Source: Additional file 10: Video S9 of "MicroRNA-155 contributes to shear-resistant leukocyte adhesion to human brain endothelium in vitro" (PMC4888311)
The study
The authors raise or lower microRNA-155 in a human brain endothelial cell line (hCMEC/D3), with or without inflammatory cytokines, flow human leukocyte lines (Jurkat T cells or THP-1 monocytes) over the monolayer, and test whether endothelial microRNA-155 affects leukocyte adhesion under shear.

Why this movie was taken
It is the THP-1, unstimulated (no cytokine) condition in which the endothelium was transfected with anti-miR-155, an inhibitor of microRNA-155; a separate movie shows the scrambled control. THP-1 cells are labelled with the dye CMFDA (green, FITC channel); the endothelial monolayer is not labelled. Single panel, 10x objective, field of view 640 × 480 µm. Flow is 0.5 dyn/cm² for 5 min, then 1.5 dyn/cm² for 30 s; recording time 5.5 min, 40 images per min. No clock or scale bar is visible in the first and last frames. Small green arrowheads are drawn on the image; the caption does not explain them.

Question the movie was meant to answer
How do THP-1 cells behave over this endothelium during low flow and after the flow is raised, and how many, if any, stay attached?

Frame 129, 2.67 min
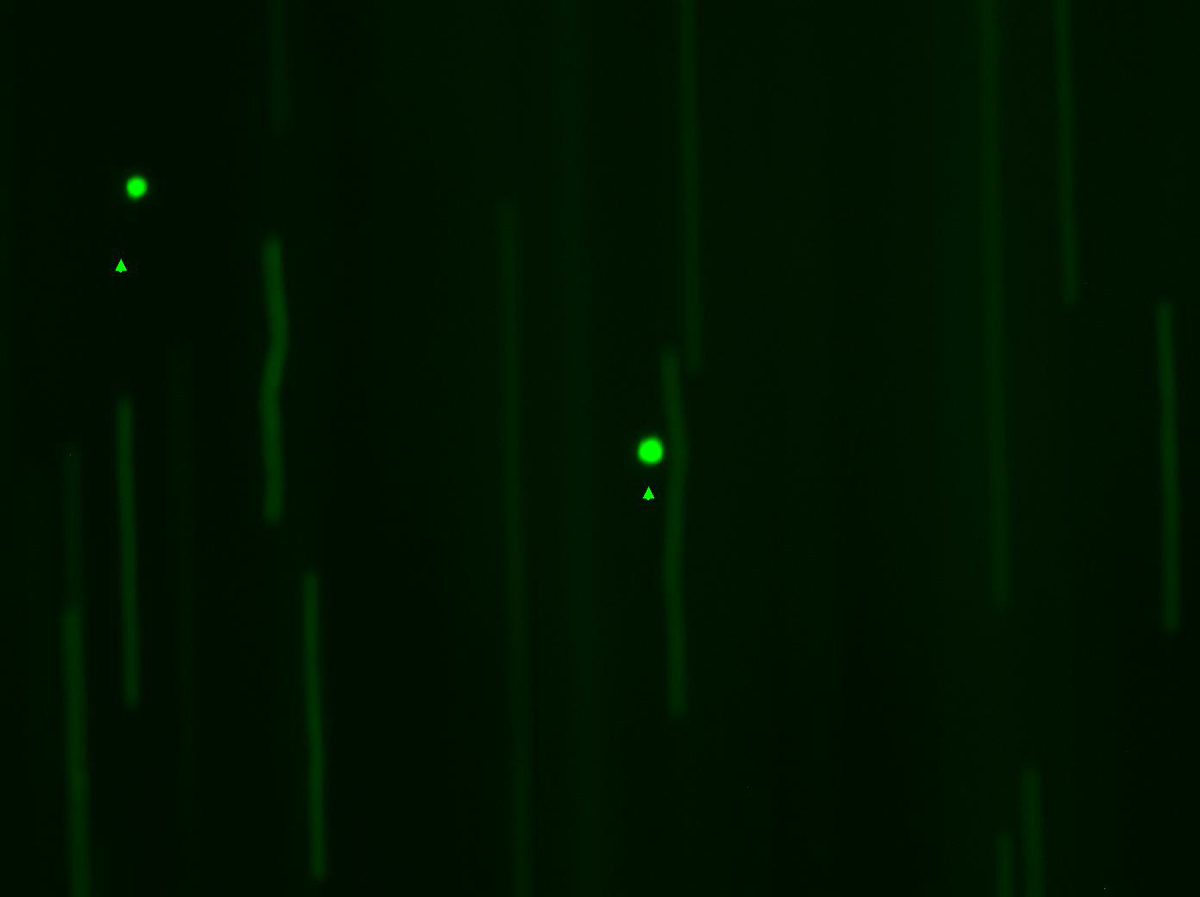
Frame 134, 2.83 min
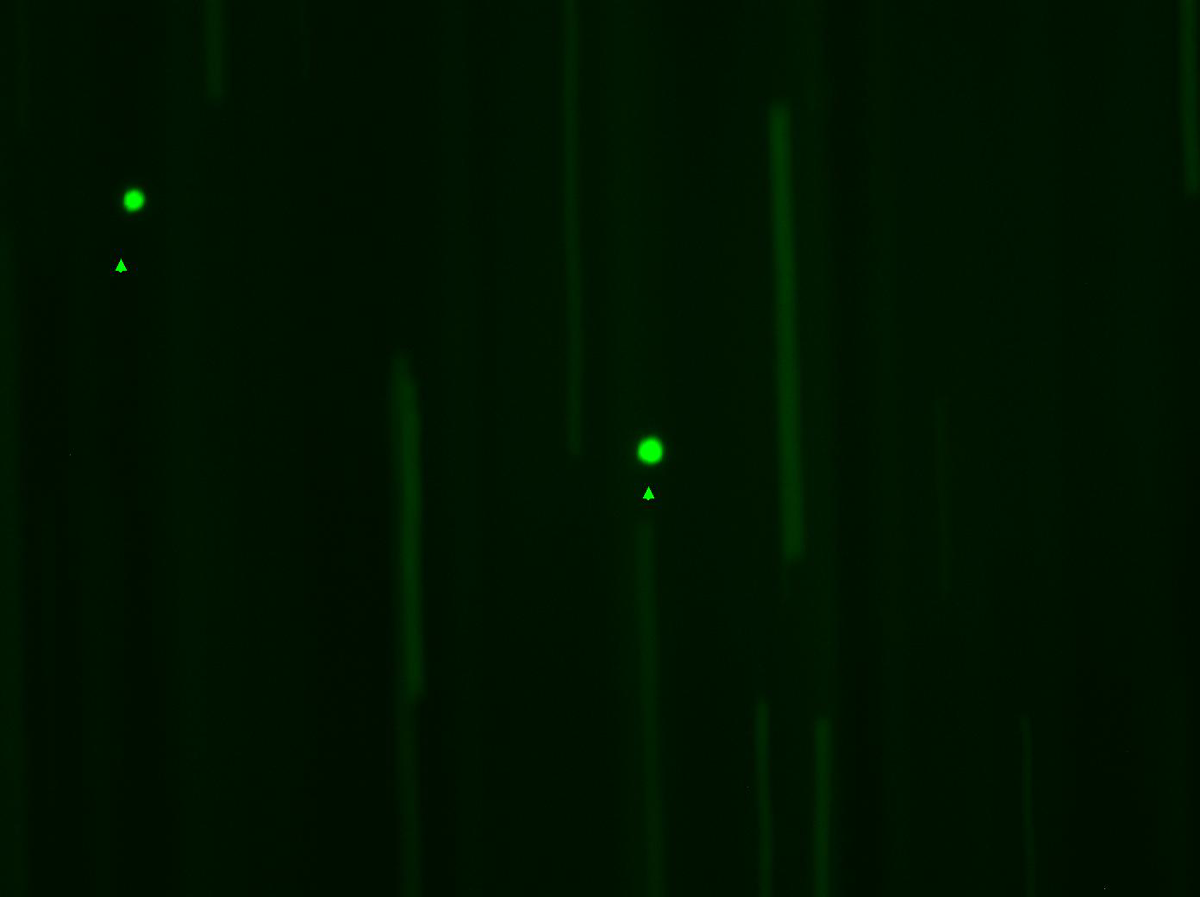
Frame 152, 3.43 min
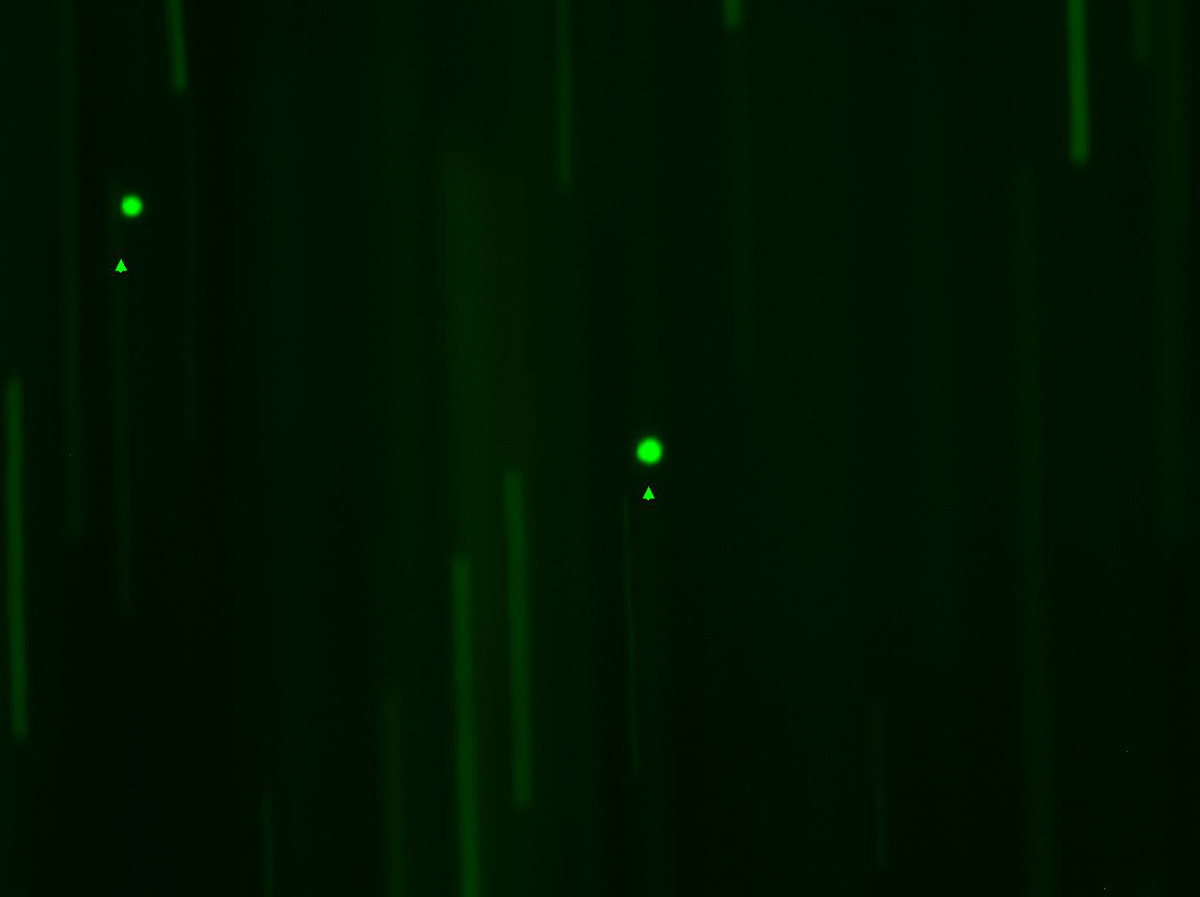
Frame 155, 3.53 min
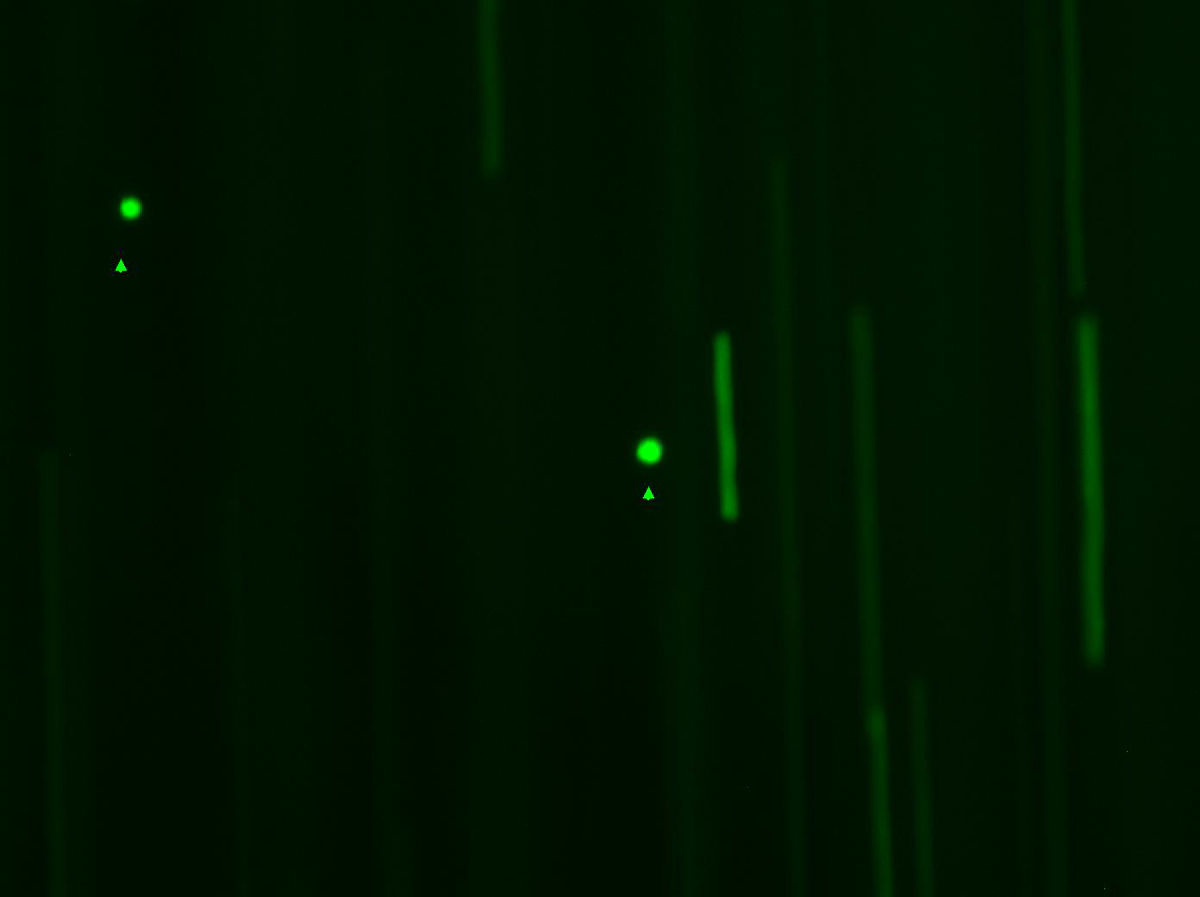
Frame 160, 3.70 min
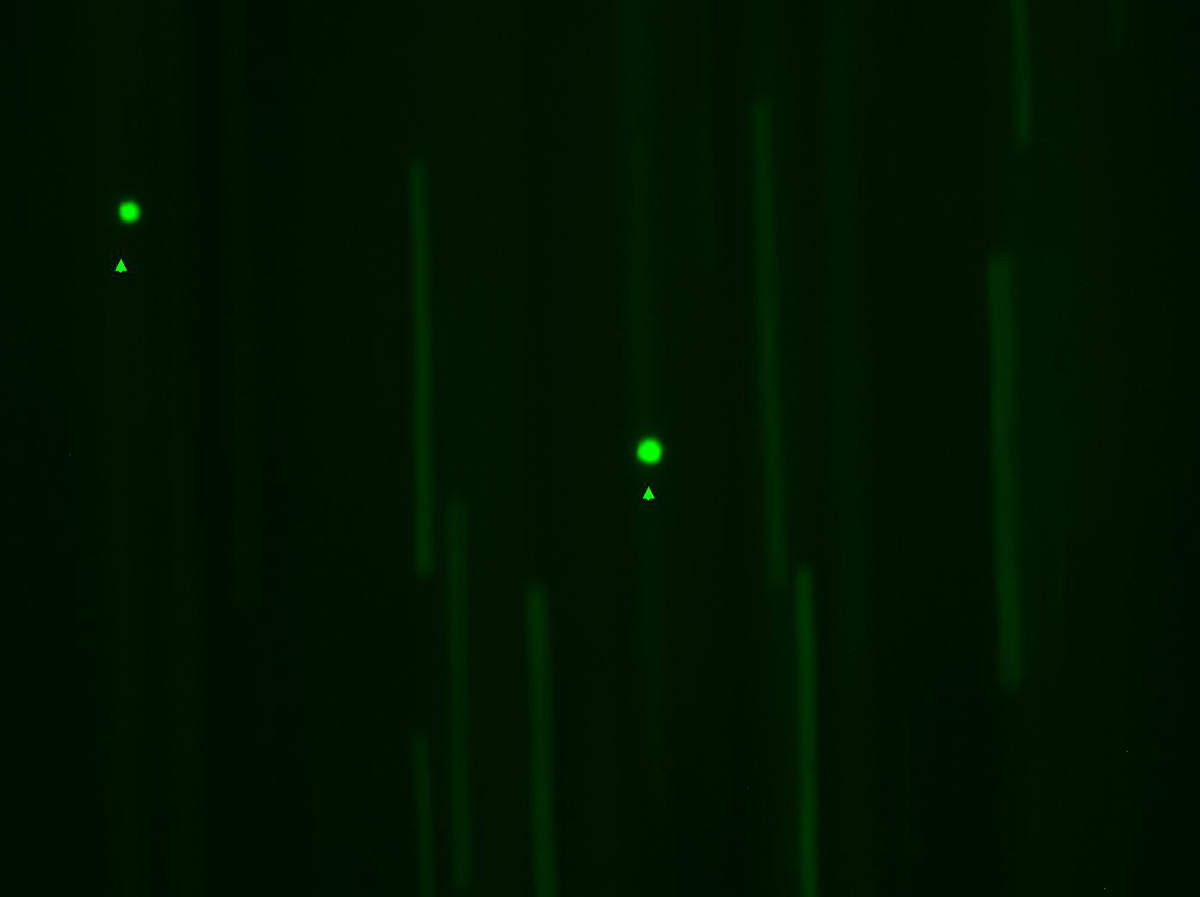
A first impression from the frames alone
The slipping monocyte drifts sideways, against the slight lateral tilt of the passing tracks. Seen: after capture this cell moves about 35 µm downstream and about 7 µm to one side, consistently in the same direction. Near-wall tracks lean slightly to the opposite side as they run downstream (for example in frames 91 and 181), so the cell's net path is roughly 10-15 degrees off the local flow axis. The first bound cell shifts sideways by about 1 µm at most, so stage drift cannot supply most of this. Inference: drag alone should carry a sliding cell along the streamline. The persistent offset suggests a guided path, such as an endothelial border or ridge, an uneven bond distribution, or slow crawling added to passive slip. The notes treat the drift only as incidental steering.

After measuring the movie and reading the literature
A slipping monocyte veers off the flow line
One loosely attached monocyte slid about 29 µm downstream over brain-vessel cells while veering about 13 degrees away from the flow; the veer is real in this one cell, but its cause is untested and it is only weakly seen in others.

What cannot be shown comes first. The endothelium under this monocyte was not imaged and nothing marks its actin, integrins or the junctions, so the cause of its path is untested. What can be checked is the path itself, in one cell.

Once bound, the second monocyte moves about 29 µm downstream and 7 µm to the left. Subtracting the first bound cell leaves 27.1 and 5.9 µm, 12 degrees from vertical. Streaks in the same upstream lane lean 0.9 degrees to the right, so the cell runs about 13 degrees off the flow. Bootstrap intervals exclude the streak direction in two separate trackings, and four intensity thresholds agree. The veer is concentrated in frames 128-173; before and after, it is absent or slightly reversed.

The motion comes in bursts, the cell stays round, and it nearly stops before the flow is raised. This looks more like bonds yielding than crawling, but that is inference. Passing cells strike it, without a significant effect on its displacement.

Does it repeat? Only weakly. A first pass suggested that most slipping cells veer, but those tracks included arrival steps and masking by the drawn arrowheads. Stricter tracking leaves seven slips in two THP-1 movies: four are at least 10 degrees off the flow, all to the left in the pre-miR-155 movie, and only one of seven has an interval that excludes the flow, in a cell touching a neighbour. The lone control cell moves 4 µm sideways without a drift reference. I therefore claim neither that the behaviour is general nor that it depends on microRNA-155.

Substrate steering remains the leading reading, at about 50%. The brightfield Jurkat movie shows swirled endothelial cells, and slip direction there correlates with their axis (rho 0.55-0.65, n=11, nominal p 0.03-0.08), although sign agreement is only 7-8 of 11. Several cells landing at one spot in the pre-miR-155 movie give a mixed result, +0.4, -4.4, -1.8 and -1.6 µm. Random bond placement, at about 33%, would explain most of these data too.

The source paper counts firmly adherent cells and reports no trajectories. The nearest known work shows rolling HL60 cells carried sideways along receptor edges inclined 10 degrees, around the same shear. What is left is a single real example of a known kind of behaviour, on a natural monolayer, without a demonstrated guide.

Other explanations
1) Random bond placement or eccentric tethers, no spatial guide: about 33%. For: bursts and pauses; 6 of 7 slips in other movies are compatible with the flow direction. Against: one sign over about 45 frames here; the bootstrap interval excludes the flow, though one path cannot exclude a persistent random one. 2) Active crawling added to slip: about 10%. For: sideways motion of the MOESM9 cell. Against: round shape, net downstream motion, near-arrest later; not tested by inhibition or a marker. 3) Collisions with passing cells: about 4%. Streaks meet the cell and mean displacement is a little larger at hits, 0.81 vs 0.58 µm per two frames, but circular-shift p is 0.15, the median is not larger (0.31 vs 0.34), and sideways motion is smaller at hits. 4) Stage drift, threshold, shape or arrowhead artefact: about 2%; excluded for most of the shift. 5) Local flow bending: about 1%; lane streaks lean the other way. Tilts of -11 to -13 in frame 165 point with the veer, but abut the bound cell and may reflect contact or blob overlap.

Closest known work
Nearest, opened by passages: PMC3110418, HL60 cells rolling on P-selectin bands inclined 10 degrees track the edges and are displaced sideways, around 0.5 dyn/cm2. Same: adhesive cells leave the flow line at similar shear and angle. Differs: a known printed pattern and selectin rolling; here an unseen endothelium and slow slip. PMC10503216 (opened by passages): neutrophils crawl on inflamed endothelium with, against or independently of flow; differs by active crawling. PMC3603207 (opened by passages): in vivo crawling relative to flow and a KC gel. PMC4726309 (opened by passages): monocyte rolling; nothing on sideways paths in what was returned. PMC9051607 (search result only): topography alters endothelial orientation and monocyte adhesion. Left as new: one THP-1 example on resting hCMEC/D3, without a shown cause.

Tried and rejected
Stage drift, threshold and shape bias, collisions, local flow tilt, sliding 30-µm streak tilts (contaminated beside the bound cell). Step-by-step sideways/downstream correlation was -0.33 and does not separate crawling from slip. My first cross-movie counts did not survive stricter tracking: before arrowhead removal, 1 of 8 intervals excluded the flow; after it, 1 of 7. The same-site test in MOESM6 was inconclusive. A claim that off-axis slip is common in this assay is dropped, as is any claim for or against an anti-miR-155 effect.

